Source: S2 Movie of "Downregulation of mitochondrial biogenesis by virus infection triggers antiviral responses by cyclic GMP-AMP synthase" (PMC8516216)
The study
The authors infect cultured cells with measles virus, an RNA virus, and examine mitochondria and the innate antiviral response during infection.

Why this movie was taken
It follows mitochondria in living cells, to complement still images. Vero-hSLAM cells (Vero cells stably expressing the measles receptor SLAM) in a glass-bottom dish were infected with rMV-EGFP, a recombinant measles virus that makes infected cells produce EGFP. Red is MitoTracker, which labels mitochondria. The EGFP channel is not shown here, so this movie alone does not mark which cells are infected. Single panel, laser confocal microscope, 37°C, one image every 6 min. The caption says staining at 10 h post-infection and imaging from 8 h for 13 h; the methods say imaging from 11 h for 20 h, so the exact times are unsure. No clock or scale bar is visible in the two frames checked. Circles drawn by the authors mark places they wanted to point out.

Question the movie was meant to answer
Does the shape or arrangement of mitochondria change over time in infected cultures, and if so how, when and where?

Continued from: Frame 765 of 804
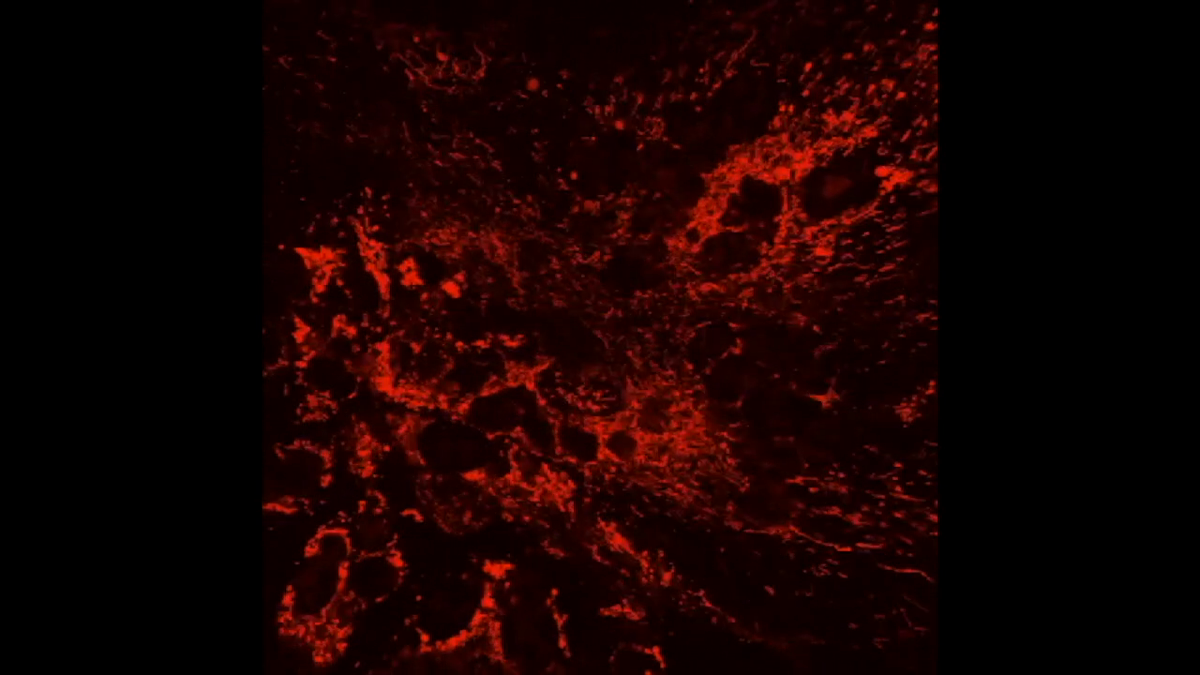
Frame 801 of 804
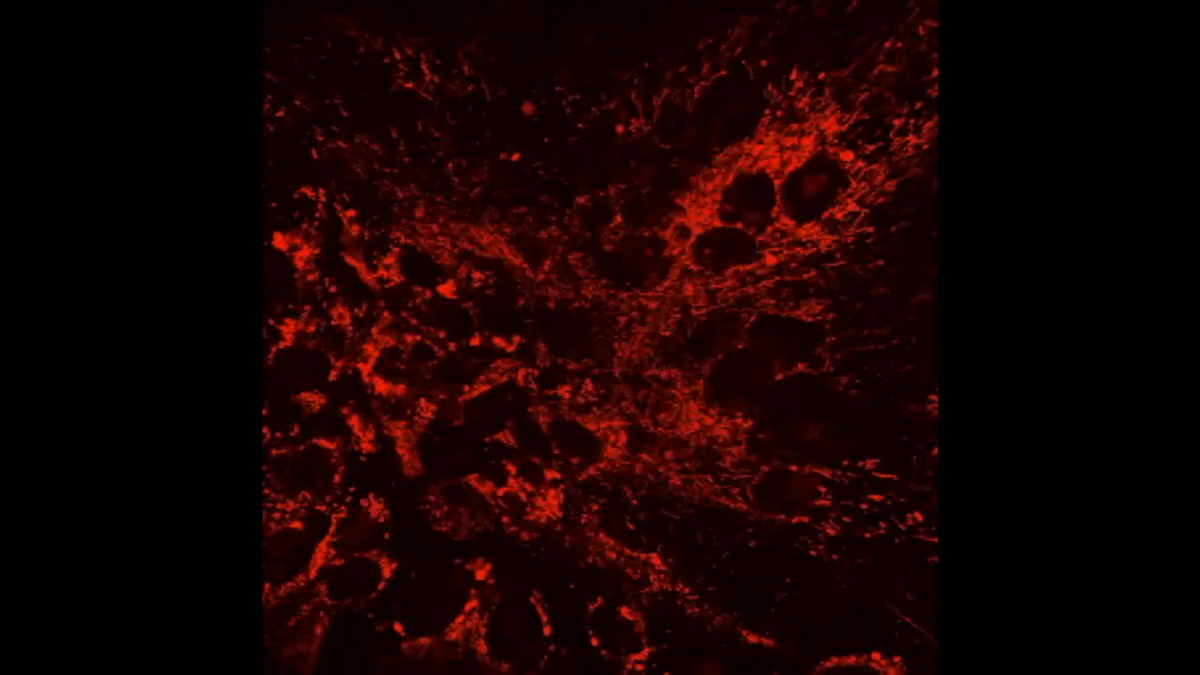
The formerly separate mitochondrial centres now join into one broad network. From early in the interval, fine mitochondria progressively fill the space between the right-edge mesh and the upper-right mass, and the upper-left network becomes an aligned band leading to the same junction. The companion EGFP recording shows this cytoplasm has been continuous for at least an hour, so mitochondria move into a space already opened by fusion, probably along shared microtubules. Whether their own membranes fuse cannot be seen.

In the upper-right region, the outer nucleus moves closer until three nuclei sit together beneath the dense, curved mass. More dark ovals clear along the new bridge. One of the two small ovals beside the right-edge mesh fills in, so it moved or left the section.

At the lower left, in cells with little or no EGFP, the oval collar opens, while mitochondria outline another nucleus near the lower gap. As the movie ends, EGFP fills most of the field, and the few cells without it are narrow and hemmed in, with compact clumps or rims. Mitochondria have repeatedly gathered and dispersed; the large meshes formed only in fused cytoplasm, whereas collars formed in cells with and without EGFP. Aligned threads persist, so there is no culture-wide fragmentation, and without mock-infected cells infection cannot be separated from fusion or crowding as the cause.

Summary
Measles virus replicates in the cytoplasm, and its fusion protein merges infected cells. The file holds about 134 images at 6 min, so it spans about 13 h, as the caption says; frame numbers are close to minutes. A companion EGFP recording of the same field shows which cells are infected. Single infected cells at the upper right began fusing by frame 33. EGFP had levelled along the right side by frame 225 (3.7 h), and it filled most of the field by the end. Early mitochondria formed collars, threads and short rods around individual nuclei. Dense meshes then appeared inside three syncytial regions circled by the authors: right edge by frame 459 (7.6 h), upper right by 501 (8.3 h) and upper left by 579 (9.6 h). These syncytia merged from about frame 579 to 700. The meshes loosened, some regathered, and by frame 801 they met as one broad network among many nuclei. Cells without EGFP, mainly at the lower left and in mid-island, kept collars or compact clumps and were squeezed.

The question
The movie answers this partly. Mitochondria do change: frames 1 and 189 show mostly collars, rods and threads of individual cells; 369 and 417 show threads spread through syncytia; 459–579 show dense meshes there; and 801 shows a wide, fine network around grouped nuclei. All three circled meshes lie in EGFP-filled, fused cytoplasm, which ties the large-scale change to infection and fusion. Collars came and went with or without EGFP, so they are not a sign of infection. There is no culture-wide fragmentation; the most rounded mitochondria lay in a right-edge cell without EGFP. Whether mesh mitochondria are fused into one network or only packed together, one optical section cannot show. Cells without EGFP may be at an early stage of infection and are crowded, so they are an imperfect control, and the circles mark selected places.

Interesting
1. Mitochondrial rearrangement lags behind cell fusion. The right-edge mesh formed nearly 4 h after EGFP levelled there, the upper-left one about an hour after its bright cell fused, and a cell fusing at frames 501–513 at first kept its mitochondrial arc. Rebuilding of microtubules or slow viral effects might set this delay. Confidence: high for a lag, low for its cause. Test: image EGFP, microtubules and centrosomes together, adding a fusion-blocking peptide before or after fusion.

2. Meshes send out long threads (frame 579) and later join (frames 765–801), so clustering does not require complete fragmentation. In other cell types, measles syncytia lost MitoTracker signal unless fusion was blocked (PMC11426520), and the viral V protein was linked to fragmentation (PMC9983871). Confidence: high for coexistence, low for connectivity. Test: photoactivate matrix GFP and follow its spread, with mitofusins or Drp1 depleted.

3. An enclosed cell without EGFP holds rounded, scattered mitochondria (frames 159–309) while its fused neighbours keep rods and threads. It might be stressed by crowding or infected too recently to show. Confidence: high for the contrast, low for the cause. Test: mark viral RNA, cell death and membrane potential, with mock-infected cultures and z-stacks.

